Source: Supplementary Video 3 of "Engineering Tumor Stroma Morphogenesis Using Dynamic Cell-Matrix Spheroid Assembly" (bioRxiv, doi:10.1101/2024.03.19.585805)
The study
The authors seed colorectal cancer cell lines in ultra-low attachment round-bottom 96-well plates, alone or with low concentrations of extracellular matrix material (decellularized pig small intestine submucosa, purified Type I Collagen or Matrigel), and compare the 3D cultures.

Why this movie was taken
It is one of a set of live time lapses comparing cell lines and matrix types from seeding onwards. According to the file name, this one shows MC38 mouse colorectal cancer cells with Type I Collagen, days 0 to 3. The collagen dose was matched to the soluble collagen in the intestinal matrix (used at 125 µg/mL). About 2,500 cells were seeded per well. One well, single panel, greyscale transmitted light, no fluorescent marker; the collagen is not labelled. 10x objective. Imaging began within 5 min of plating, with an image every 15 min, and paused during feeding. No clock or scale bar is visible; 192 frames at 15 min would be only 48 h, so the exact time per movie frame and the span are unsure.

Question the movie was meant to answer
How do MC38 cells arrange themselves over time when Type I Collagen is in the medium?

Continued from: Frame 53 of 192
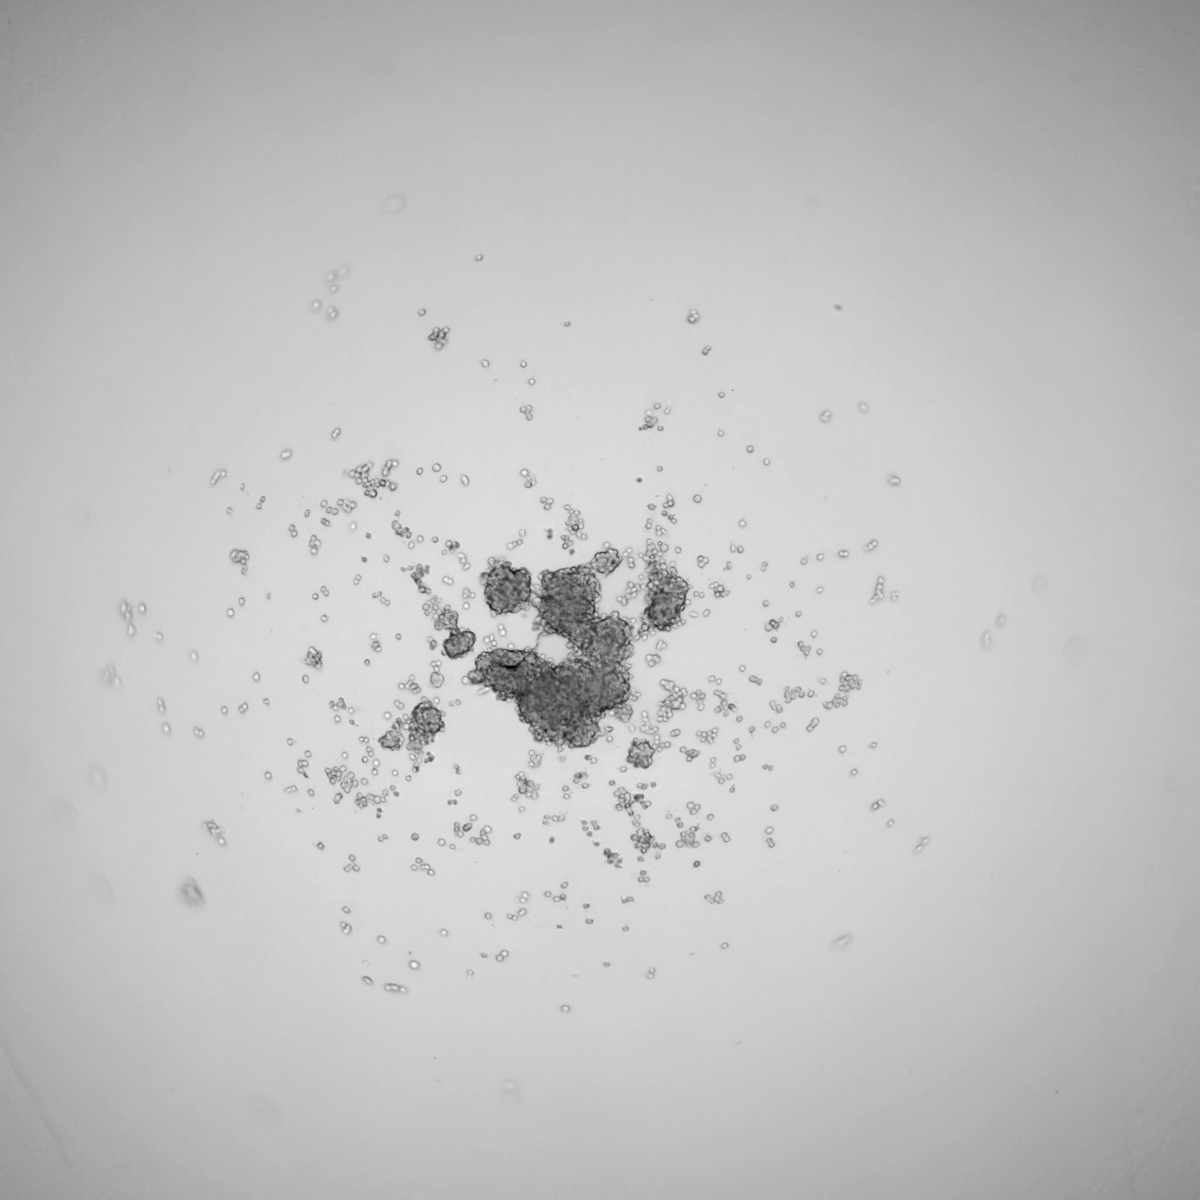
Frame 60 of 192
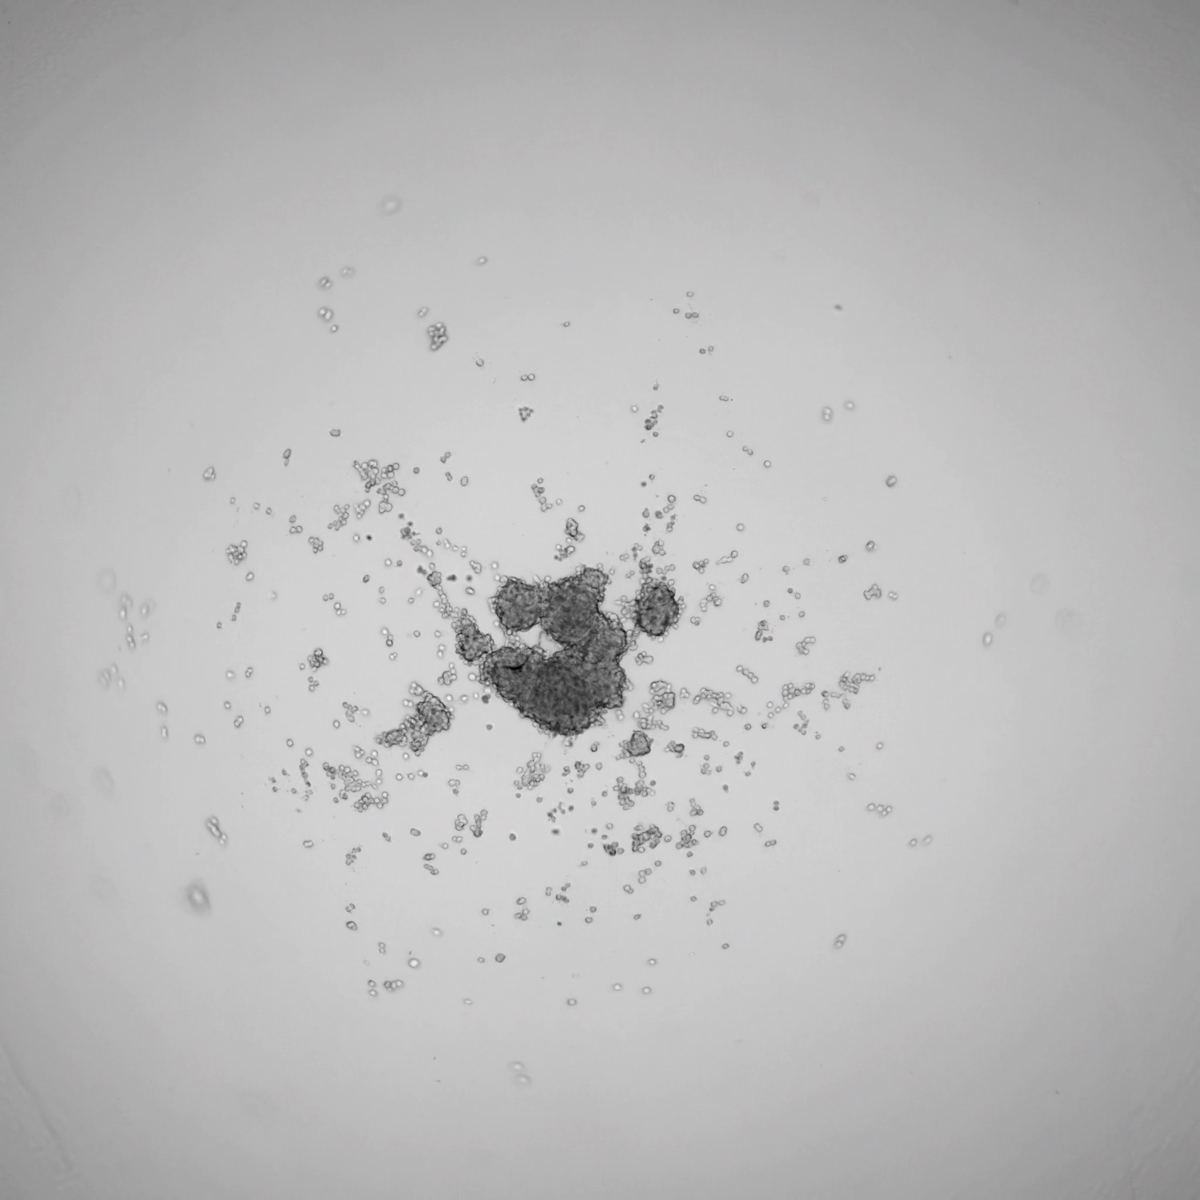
The MC38 aggregates are still pulling together, and the pull now seems to run along lines longer than a cell-cell contact. Over nominally under two hours, the upper-left cluster closed its narrow gap to the upper mass, and a broadening neck now joins them. The main body's lower edge drew up and its left tip blunted, continuing the surface-reducing flow.

The small left cluster stretched and moved in until it met, or nearly met, the left-central aggregate. Behind it, loose cells lined up into a narrow, nearly straight file pointing outward. The right aggregate also moved inward and rounded, with a few cells bridging toward the main body. Cells strung along tensed collagen fibrils would explain the file, although a stretched cell chain could look similar without a collagen label.

This weakens my view that recruitment is purely local, but many outer cells barely moved, so any collagen links are patchy. The hole remains open, still crossed by a fine strand.

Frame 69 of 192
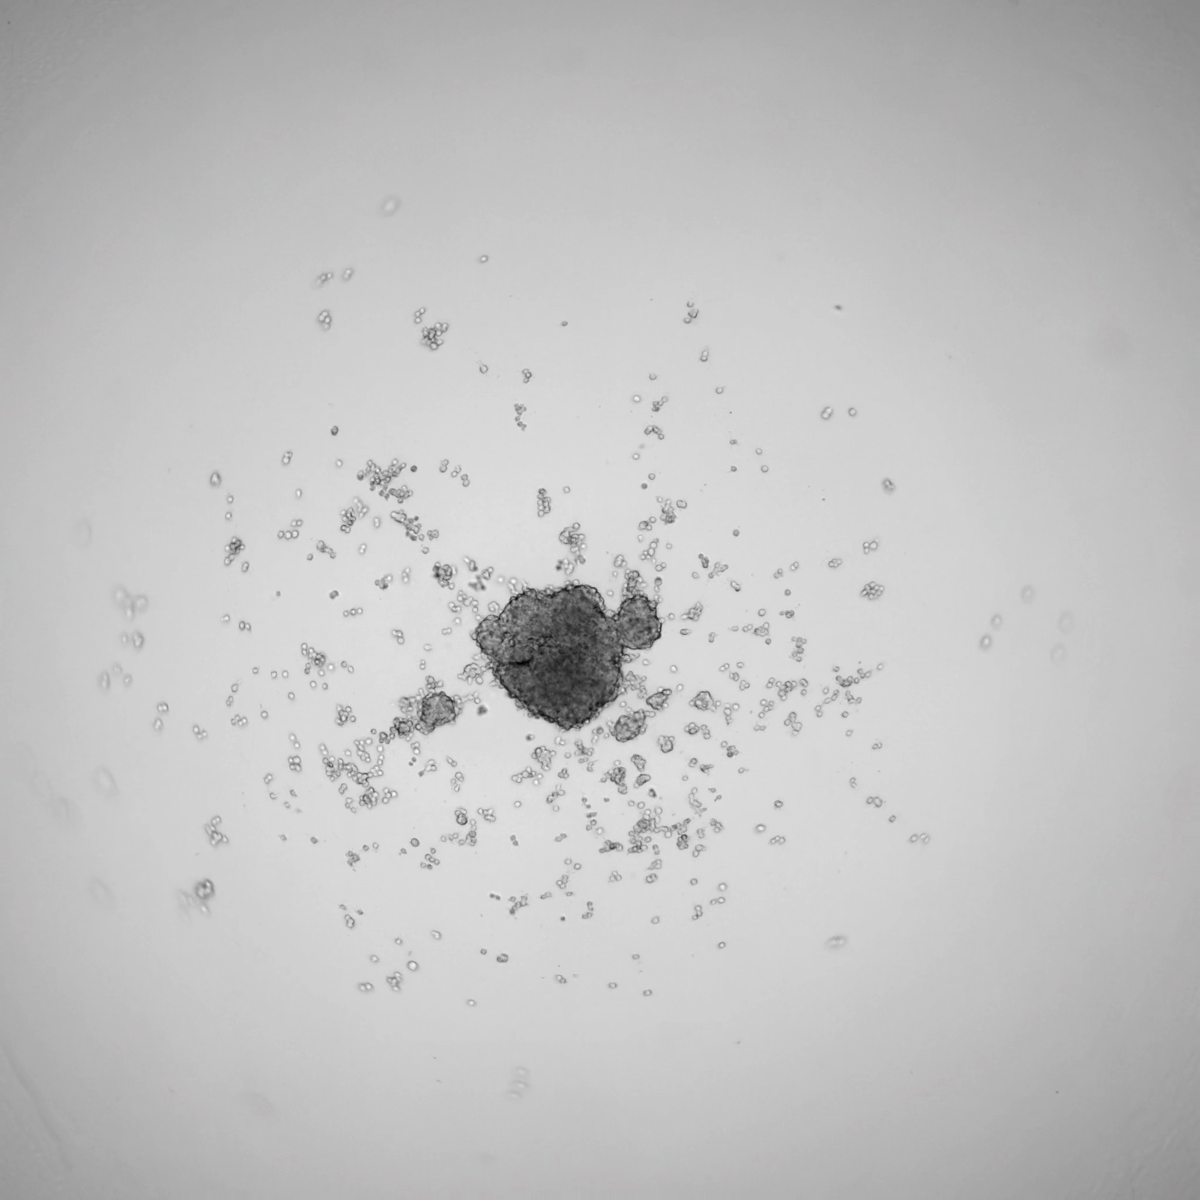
The MC38 tissue has closed its central gap and become one compact mass, probably because two adhesive surfaces were drawn together by cortical tension. The upper lobes moved down onto the left-central tissue, and within nominally an hour or so the gap narrowed to a seam, which then faded. Because only a strand spanned its left side, this was the shutting of a cleft. Overlapping tissue could still hide a small internal space.

The small left cluster is now a shallow bump on the main body, while the right aggregate has joined through a narrow neck, an earlier stage of the same fusion. The dark knot remains embedded.

The file of cells behind the left cluster broke into separate clumps that stayed outside. If a collagen fibril aligned them, it did not hold as a lasting tow line, which weakens that idea without excluding it. Nearby, the lower-left and lower-right groups are rounding independently, and most outer cells remain uncollected.

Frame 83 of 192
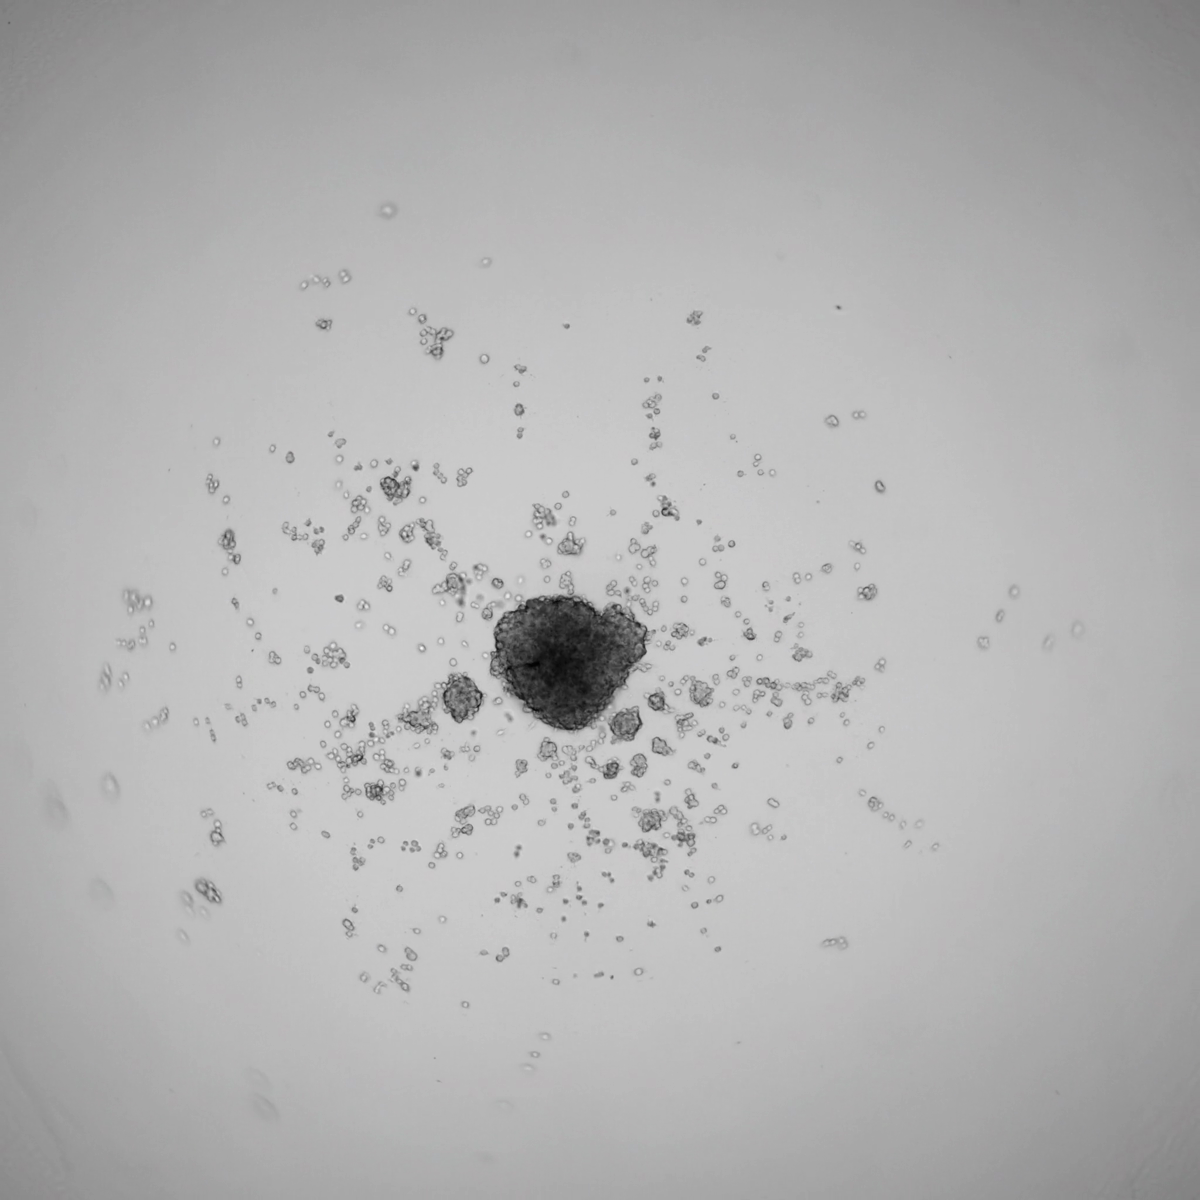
The main MC38 mass is absorbing its last attached neighbour and rounding up into a thicker spheroid. Over nominally three and a half hours, the neck to the right aggregate widened steadily until that aggregate became a broad shoulder, with only a shallow notch marking the join, and the left bump flattened into the margin. The whole tissue became narrower while its core darkened, so cells are probably stacking deeper as cortical tension reduces exposed surface. Darkening alone does not show cell death or hypoxia in the core.

Nearby, the lower-left aggregate compacted, parted from its trailing clumps and moved a few cell diameters inward, yet a gap to the main mass remains. No bridge is visible, so sliding down the curved floor or pulling on unseen collagen could both explain this. Loose groups below the mass and at upper left also tightened into small aggregates, while most outer cells stayed scattered. Local compaction is still outpacing long-range collection.

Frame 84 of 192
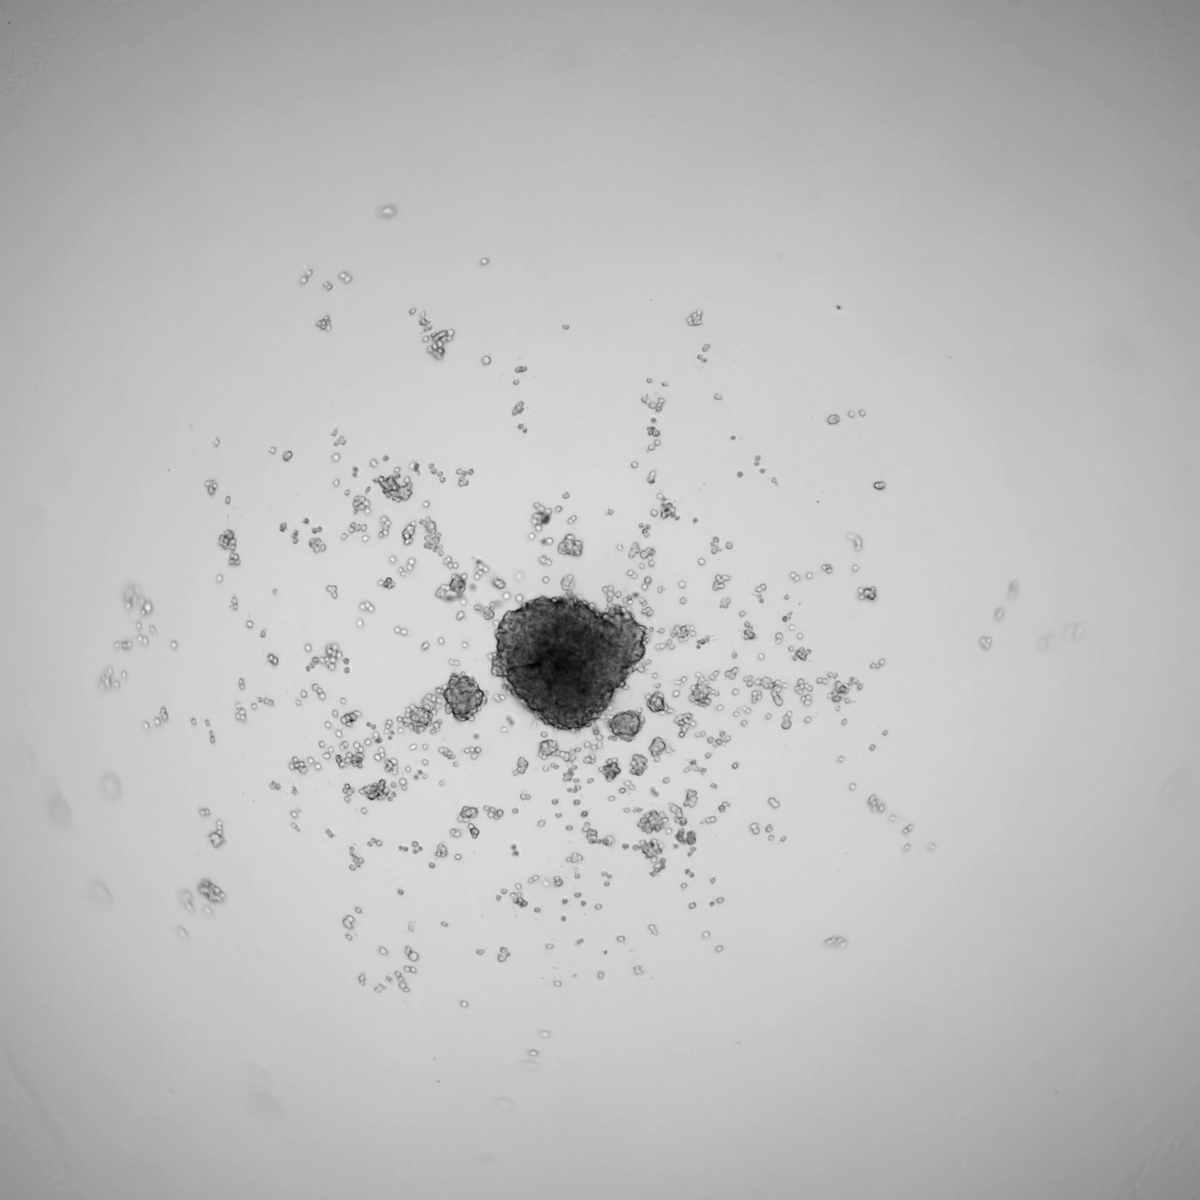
The MC38 tissue is now a cohesive core inside a weakly held fringe, and this single step shows the contrast without any special event. The main spheroid keeps its shape, shoulder notch and dark inclusion almost unchanged. Around it, loose groups turn, open or tighten: the upper-left cluster spreads into a ragged arc, and many single cells shift by up to about a cell diameter.

The fringe changed by as much in each of the preceding frames, and the upper-left cluster had already alternated between ragged and compact. So this is its ordinary restlessness, with no sign of a disturbance or a gap in time. Cells held by few contacts can pivot and change neighbours continually, probably through their own cortical activity and weak fluid motion, whereas broad contacts hold each cell's place in the spheroid.

The group trailing the lower-left aggregate gathers toward a disc. Neither that aggregate nor the one below right has fused with the spheroid. The overall pattern of outer cells survives all this local movement, perhaps because collagen lightly tethers them.

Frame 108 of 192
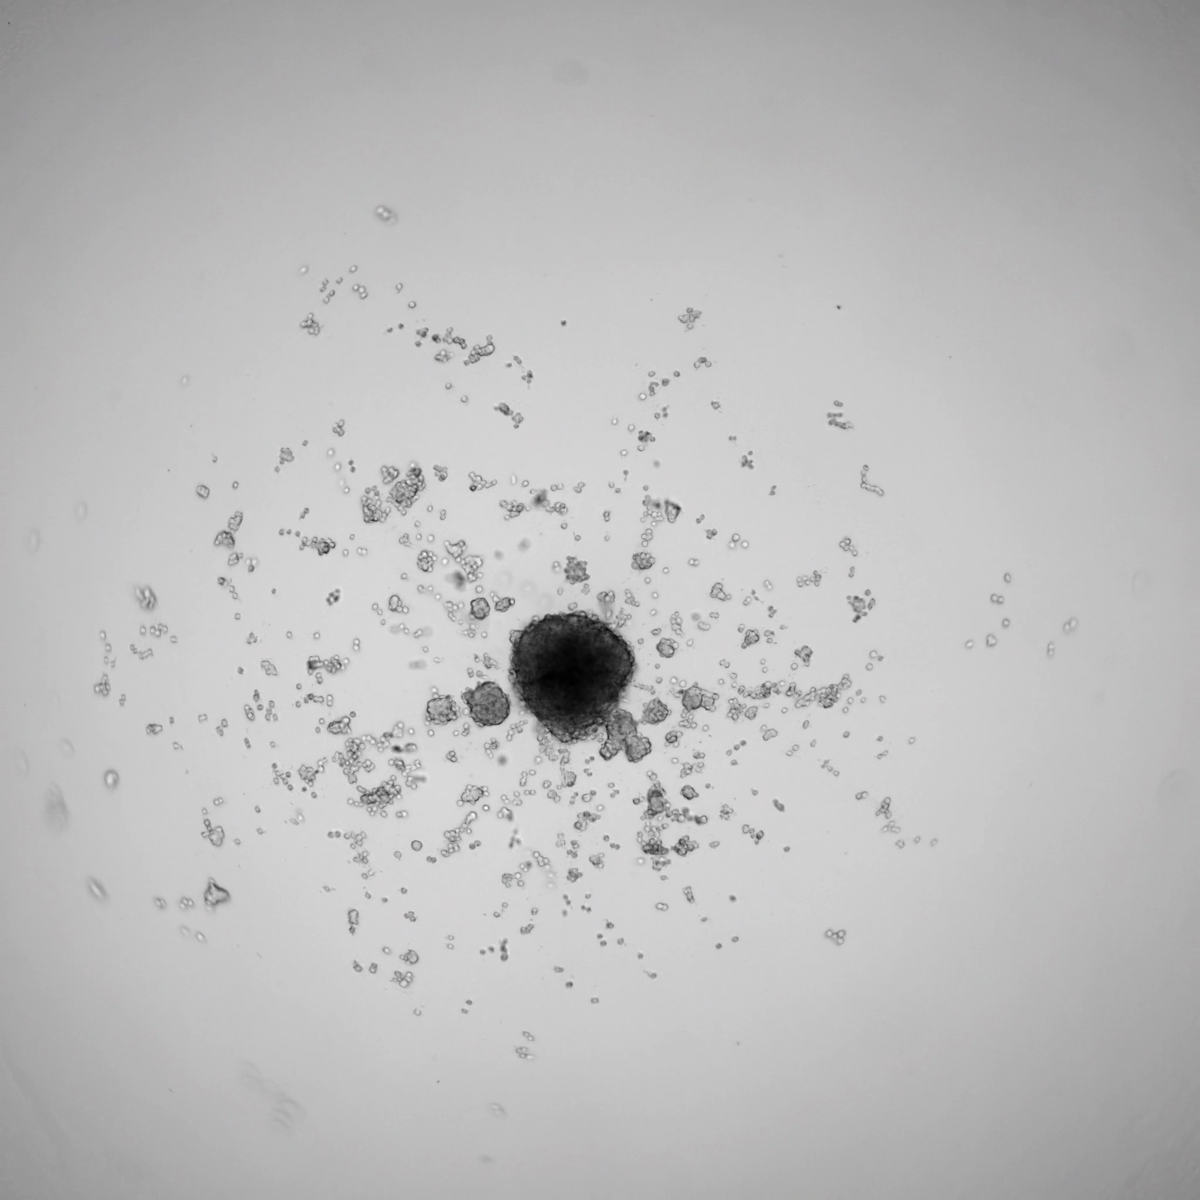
The main MC38 mass is now a nearly round spheroid, as the right shoulder finishes merging into it. Over nominally six hours, the shoulder gradually sank into the margin and the notch disappeared. The spheroid's outline shrank by roughly a sixth while its interior darkened, so its cells are probably packing more tightly and stacking deeper under actomyosin tension. Cell loss could contribute, but no comparable shedding is visible.

The next round of recruitment has begun below right. The nearest aggregate drew against the spheroid partway through the interval and joined small neighbours into a lobed appendage, whose deep notches show that fusion is still early. The lower-left aggregate enlarged slightly, probably by capturing cells or through division, and moved inward as the spheroid's edge receded. It nearly touches the spheroid now, and its trailing disc has also tightened and followed. Gravity or unseen collagen links could explain this convergence.

Farther out, the fringe is growing. An isolated cell below the spheroid became a close pair that then began to part, almost certainly by division, and single cells near it also became pairs. The area covered by outer cells rose by about a fifth, although neighbours were lost to the spheroid. Small groups keep compacting, but collection still weakens with distance.

